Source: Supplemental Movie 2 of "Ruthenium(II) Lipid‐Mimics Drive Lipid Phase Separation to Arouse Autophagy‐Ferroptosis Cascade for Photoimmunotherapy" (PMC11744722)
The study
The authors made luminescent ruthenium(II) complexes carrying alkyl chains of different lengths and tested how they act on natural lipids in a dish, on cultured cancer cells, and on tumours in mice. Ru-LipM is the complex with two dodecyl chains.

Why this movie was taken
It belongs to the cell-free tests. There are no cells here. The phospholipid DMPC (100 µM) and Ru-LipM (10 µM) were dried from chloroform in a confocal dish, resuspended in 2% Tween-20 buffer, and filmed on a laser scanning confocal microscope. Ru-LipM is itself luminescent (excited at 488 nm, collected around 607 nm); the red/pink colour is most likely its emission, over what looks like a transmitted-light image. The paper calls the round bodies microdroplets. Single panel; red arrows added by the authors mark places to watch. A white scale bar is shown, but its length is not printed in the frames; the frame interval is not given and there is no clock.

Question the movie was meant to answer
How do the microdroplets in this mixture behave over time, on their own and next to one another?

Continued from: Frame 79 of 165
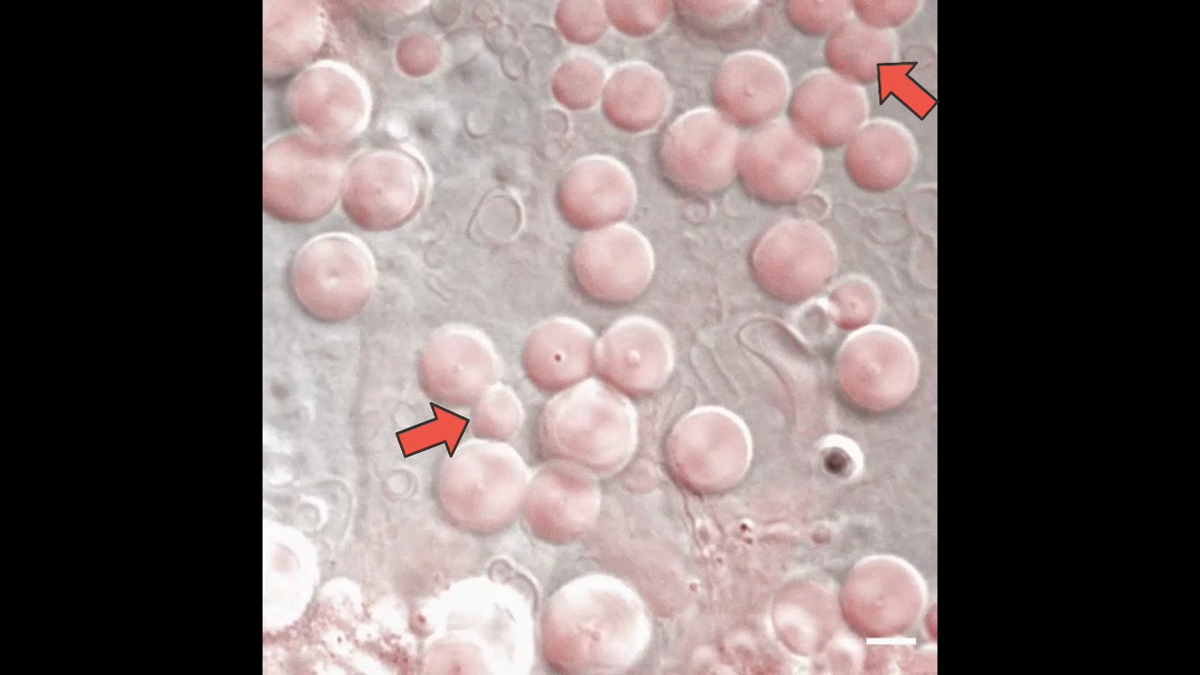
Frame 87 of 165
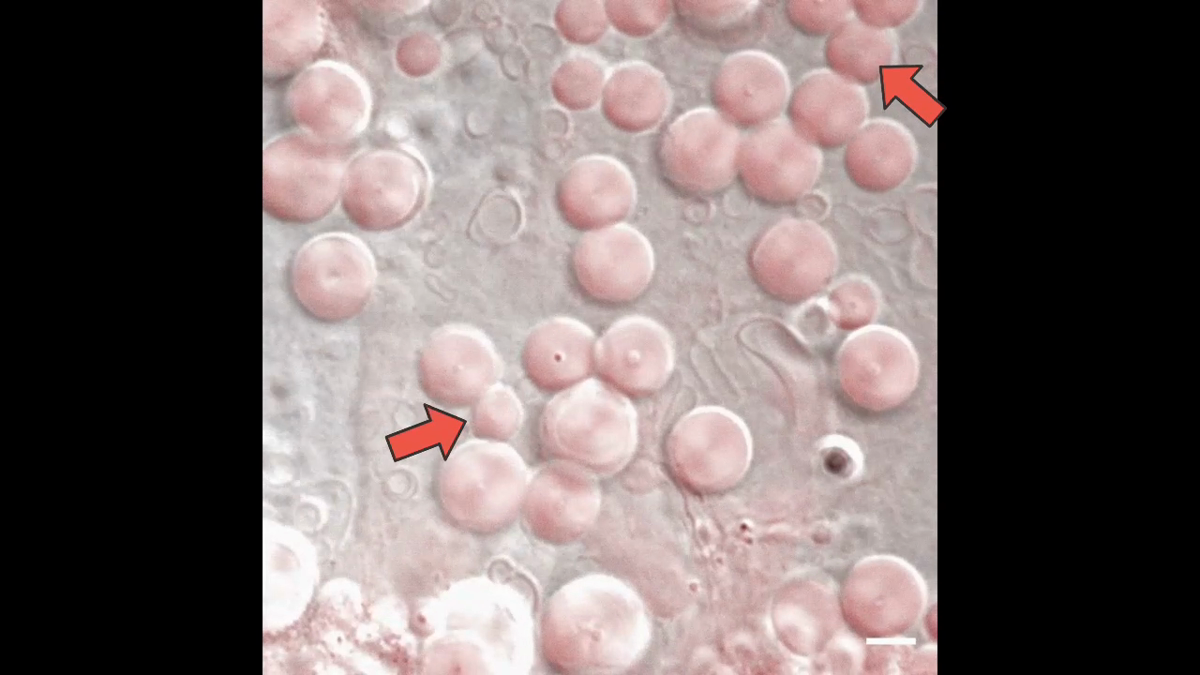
The system did not visibly change over this interval. The lower marked microdroplet keeps its reduced width and its slightly pointed top against the large droplet above, the upper marked droplet stays separate, and the thin-walled vesicles hold identical outlines. This is again probably one held image. The droplet's losses have come only when the picture as a whole refreshes, so a quiet stretch does not mean that exchange of lipid and Ru-LipM has slowed.

The small emissive droplet still does not visibly pass Ru-LipM to its weakly emissive partner, whose wall stays distinct from it.

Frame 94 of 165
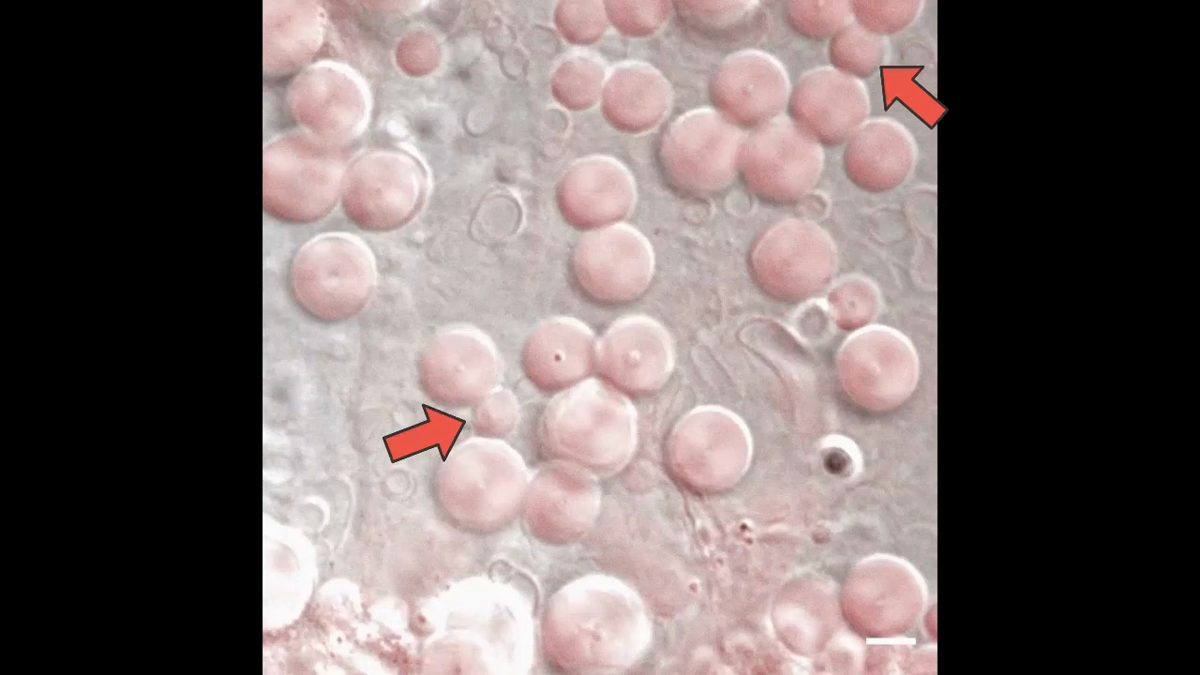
Both marked microdroplets are now losing material. The upper one, which had kept its size until now, loses about a quarter of its width in one step, more than half its volume if it is a sphere. The lower one narrows by another tenth or more, to less than two thirds of its starting width, and loses its pointed top. The Ru-LipM signal at the centre of the lower one changes little as it shrinks, so lipid and complex are probably leaving together rather than the complex alone.

The neighbours do not simply hold still. At the upper site, the droplet above and to the right extends about a tenth of a droplet width toward the shrinking one, and the droplet below shifts slightly up. Touching neighbours may be drawn in by adhesion as the space opens, or may be taking up the lost material.

Isolated droplets, including the small one at upper left, do not shrink; they are about 3–4% wider than at the start. Ordinary ripening through Tween-20 micelles should favour the largest droplets and drain small ones like this, so transfer through hidden contacts looks somewhat likelier. No neck is visible, however. The middle thin-walled vesicle beneath the upper cluster shows a clearer wall than before, probably through a shift in height.

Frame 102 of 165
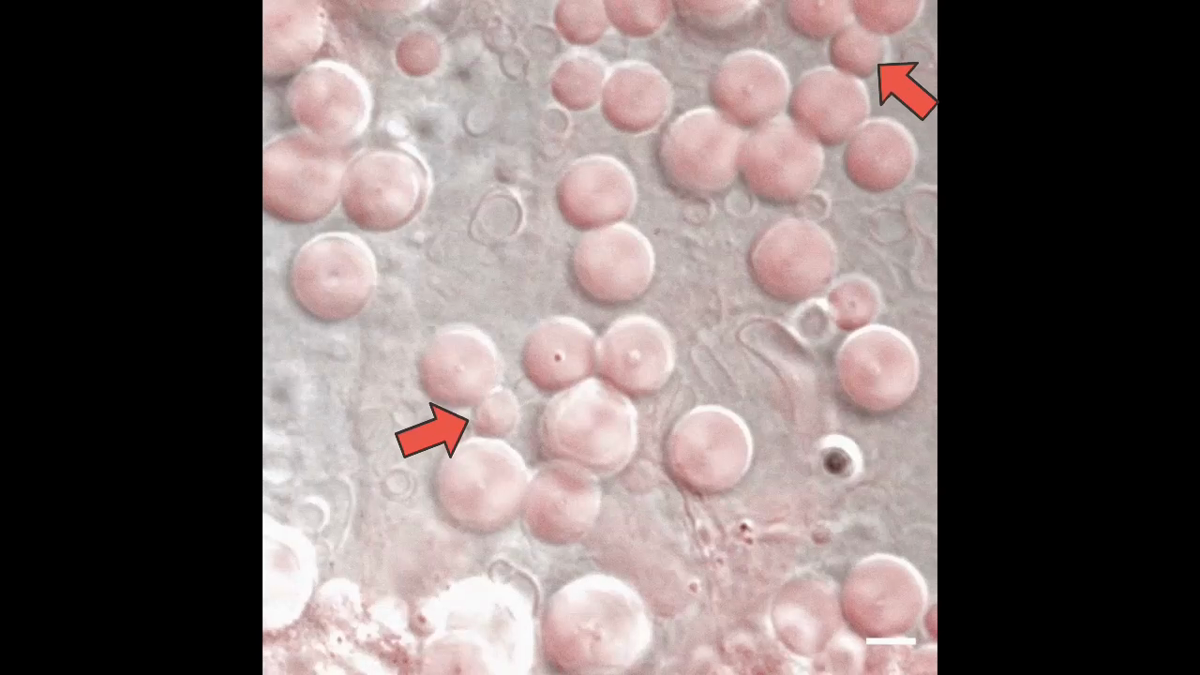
The system did not visibly change over this interval. Both marked microdroplets keep their reduced sizes, and their larger neighbours neither grow nor open a neck toward them. Nothing here separates transfer through hidden contacts from a route through the fluid.

The thin-walled vesicles are the more telling evidence. Even the small ones beneath the upper cluster hold exactly the same outlines and positions, although floppy bilayers in water should flicker and drift. Total stillness in bodies this small probably means that one recorded image is being held across these frames. The droplets' behaviour is better judged from one refresh to the next, and across those both marked droplets have shrunk.

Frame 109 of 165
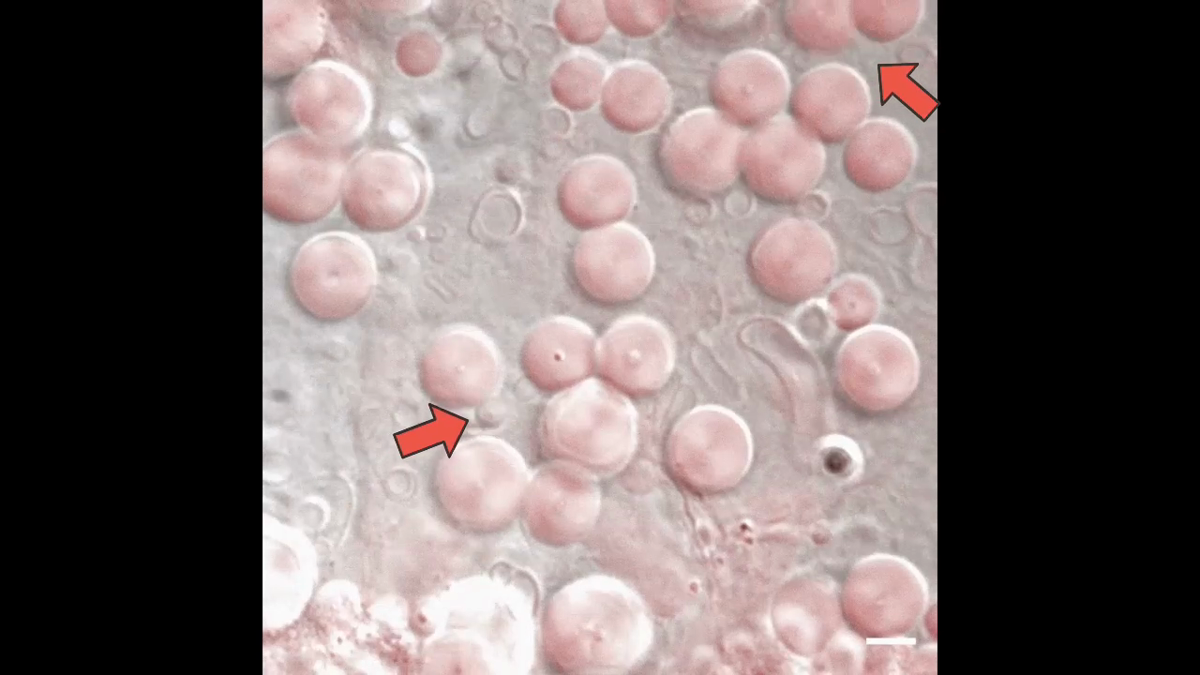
Both marked microdroplets have now lost their separate identity. The upper one vanishes, and the droplet that touched it from above slides into the vacated space: its central mark moves toward the gap by about an eighth of a droplet width. Its lower edge looks smeared, as if it moved or reshaped while being scanned. The droplet beside it, above and to the right, also reaches further in. The lower one leaves only a small, nearly non-emissive, thin-walled body, perhaps residual membrane or a vesicle that lay behind it.

Uptake by larger neighbours is still the likeliest fate, but it is not seen. The remaining volume of the lower droplet should widen the droplet above it by only about 4%, and no such gain can be measured. Isolated droplets have meanwhile become about 3–5% wider than at the start, so a small gain in a neighbour would not prove transfer. The isolated small droplet and the one beside the dark vesicle persist, which argues against general dissolution, although a close large neighbour could also speed loss through the fluid.

Both losses fall in one step, so a recording gap may hide whether the end was a sudden merger or continued draining. Any barrier at these interfaces was not lasting, although many other pairs remain separate.

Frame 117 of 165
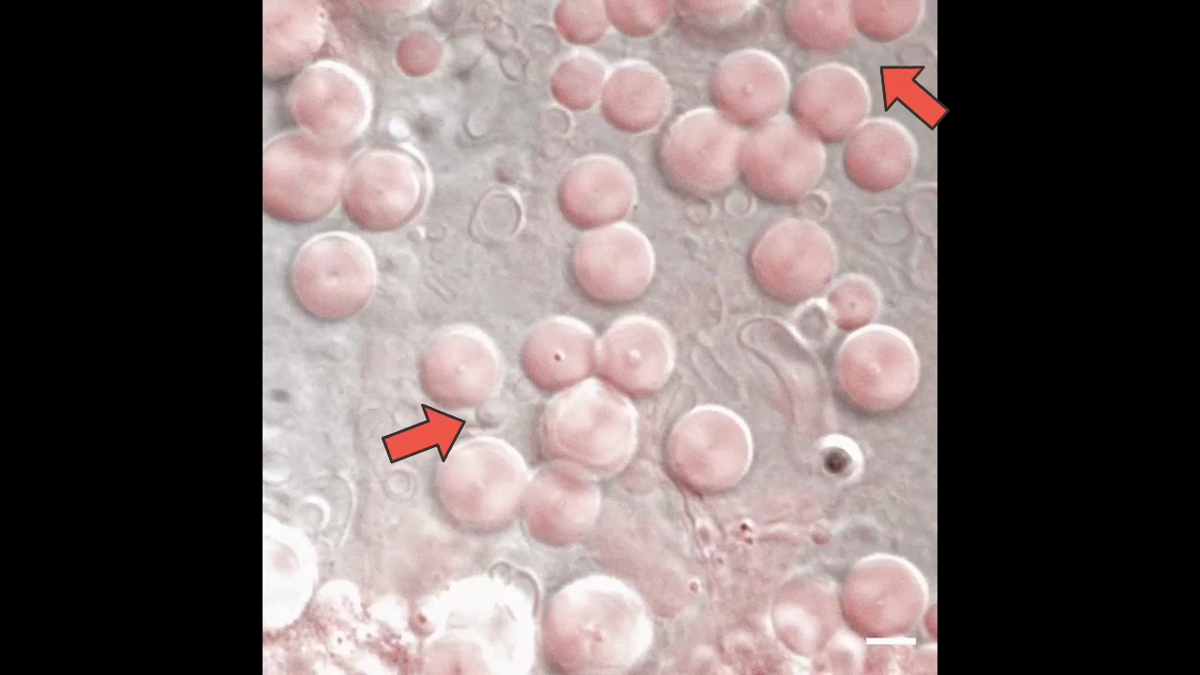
The system did not visibly change over this interval. The two marked microdroplets have not reappeared, the droplets beside their former sites neither grow nor shift, and even the floppy thin-walled vesicles keep identical outlines. This again looks like one held image, so it cannot show whether the neighbours have finished moving or taking up lipid and Ru-LipM. The small, weakly emissive body at the lower site also remains. A faint thin-walled outline can be made out beside the upper site, but it was already visible while the droplet was there, so it is not a remnant.

The small droplet beside the dark vesicle is a useful comparison, since it keeps its size close to a large droplet. Proximity alone would feed loss through the fluid there too, so transfer through particular contacts stays likelier, but unproven.

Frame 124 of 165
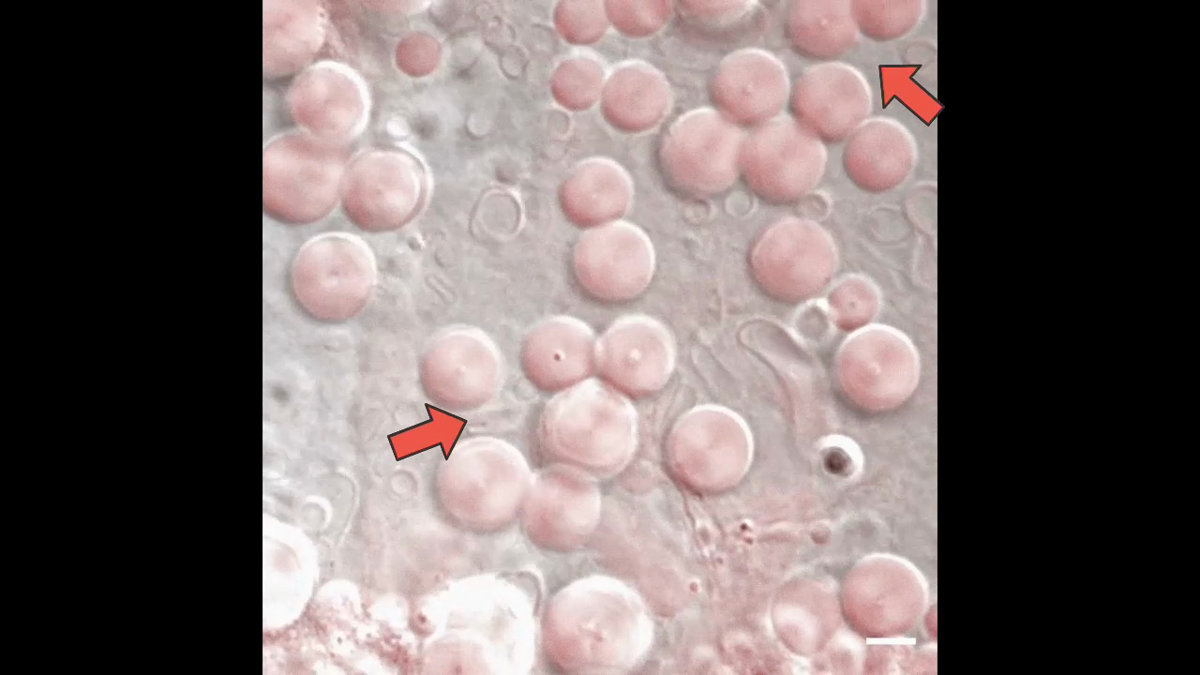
The droplet network is still rearranging around the sites where the marked microdroplets were lost. At the upper site, the droplet bordering the vacated space from above slides further in, its central mark moving by roughly another eighth of a droplet width. Its curvature suggests no clear gain in size, so this is mainly displacement, perhaps pulled by contact with its neighbours or pushed by flow, rather than growth by uptake of lipid and Ru-LipM.

At the lower site, the small thin-walled body is gone and only faint lines remain, so it has drifted away, left focus or collapsed. The large droplets above and below stay separate. The droplet at the lower right of this cluster also begins to slide out from beneath its larger neighbour.

The upper droplet of the central stacked pair narrows by about a twentieth in this step, bringing its loss to about a tenth since the start. Its partner is about 5–6% wider than at the start, much like isolated droplets, so the partner's gain does not show where the material went. A third droplet is therefore shrinking against a neighbour of nearly equal size. The small droplet beside the dark vesicle is stable, so close contact alone does not ensure loss.

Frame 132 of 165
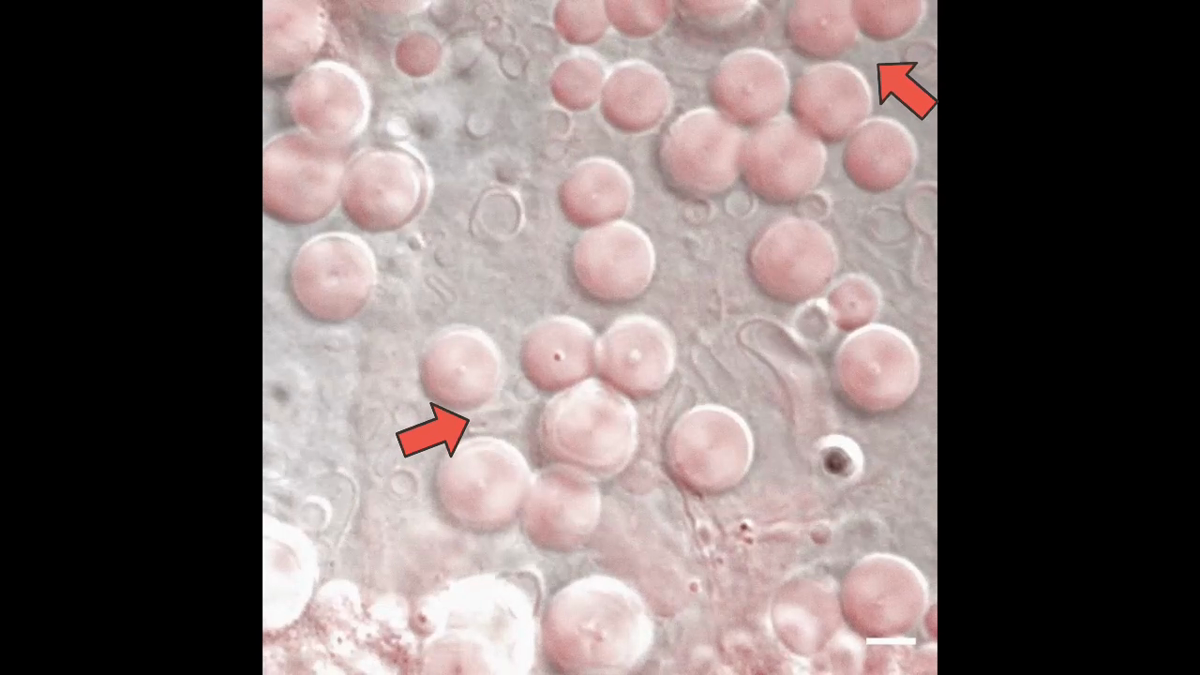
The system did not visibly change over this interval. The droplet that slid into the upper vacated space keeps its place, the lower site stays empty apart from faint lines, and even the small floppy vesicles beneath the upper cluster hold identical outlines, so this is probably one held image again. It cannot show whether that sliding has ended, and it does not test the narrowing in the central stacked pair.

The static arrangement still shows which contacts survive. Many of the remaining touching microdroplets are close in size, so their internal pressures should differ little and any net transfer of lipid and Ru-LipM between them should be slow. There are exceptions: a clearly unequal pair lies near the top of the field, and a small droplet is wedged beside the dark vesicle and a large droplet. Their survival suggests that size difference alone is not enough, and that a contact probably also has to breach its detergent or charge barrier.

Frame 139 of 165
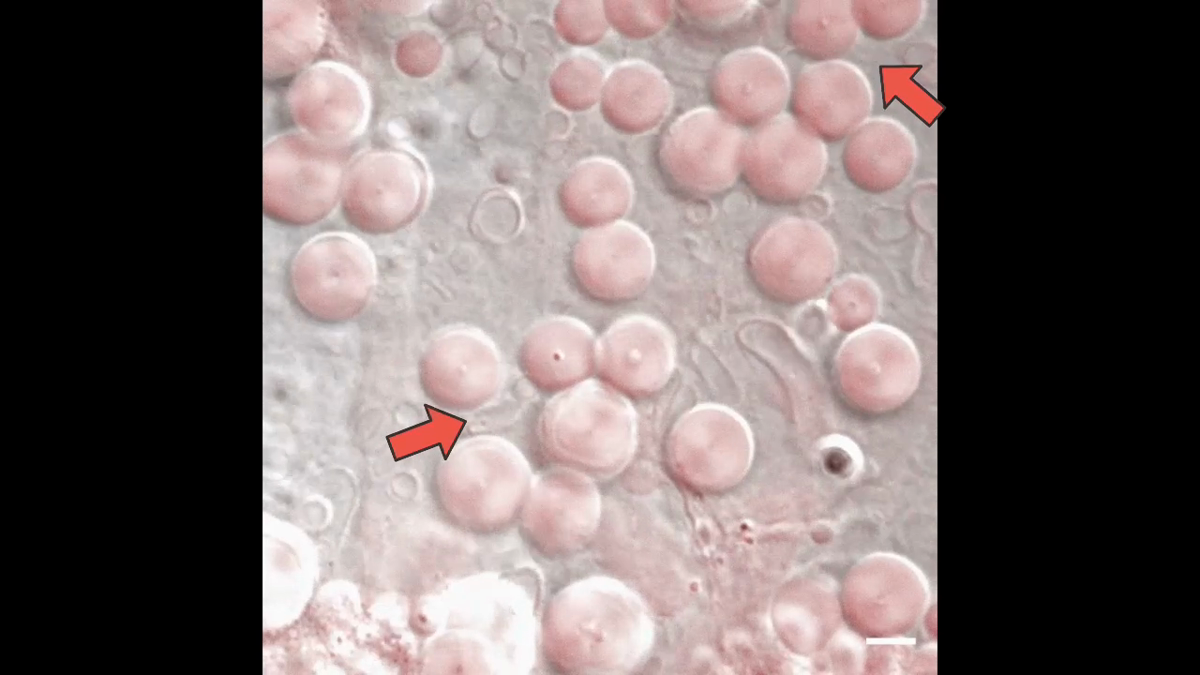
The droplets around the lost ones are still moving, while the surviving pairs stay separate. The droplet at the lower right of the lower cluster slides further out from beneath its larger neighbour, and the droplet that moved into the upper site now meets the one below it. Both movements probably reflect adhesion and relaxation into freed space rather than fusion, because their outlines remain distinct.

The weakly emissive membranes change too. The wall of the dark vesicle beside the small emissive droplet becomes fainter without a clear change in size, and the middle of the three small vesicles beneath the upper cluster fades but can still be made out. Tween-20 could be drawing lipid from these thin walls, but rising or sinking out of focus would look much the same. Drift is certainly plausible: faint vesicles become visible near the vacated lower site, and one in the upper left gap now looks elongated.

The small emissive droplet keeps its size and emission. In the central stacked pair, the upper droplet does not narrow further in this step, but it stays about a tenth narrower than at the start.

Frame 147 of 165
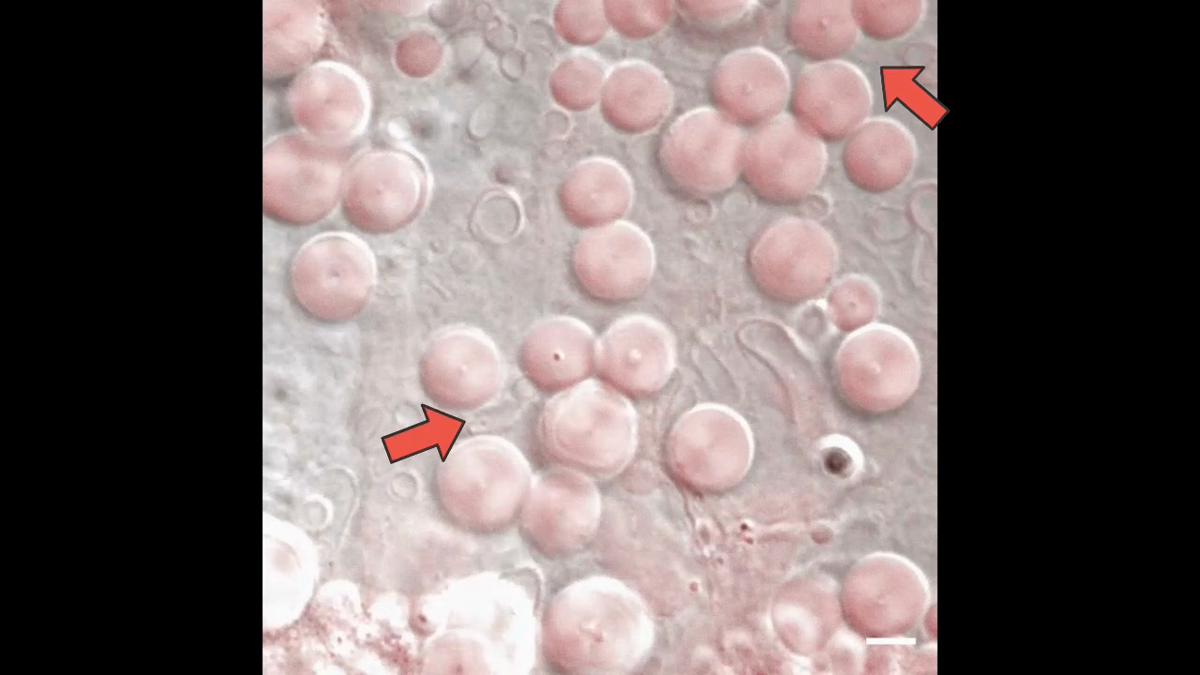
The system did not visibly change over this interval. The microdroplets keep their sizes, contacts and separate edges, the two sites where marked droplets were lost stay free of emissive bodies, and even the thin-walled vesicles hold identical outlines. This is probably one held image again, so the stillness cannot show that exchange of lipid and Ru-LipM has stopped.

The middle small vesicle beneath the upper cluster remains faint but does not fade any further, so nothing here supports gradual dissolution by Tween-20; its earlier change may have been only a shift in height. The dark vesicle beside the small emissive droplet also keeps its size, and that droplet shows no gain or loss.

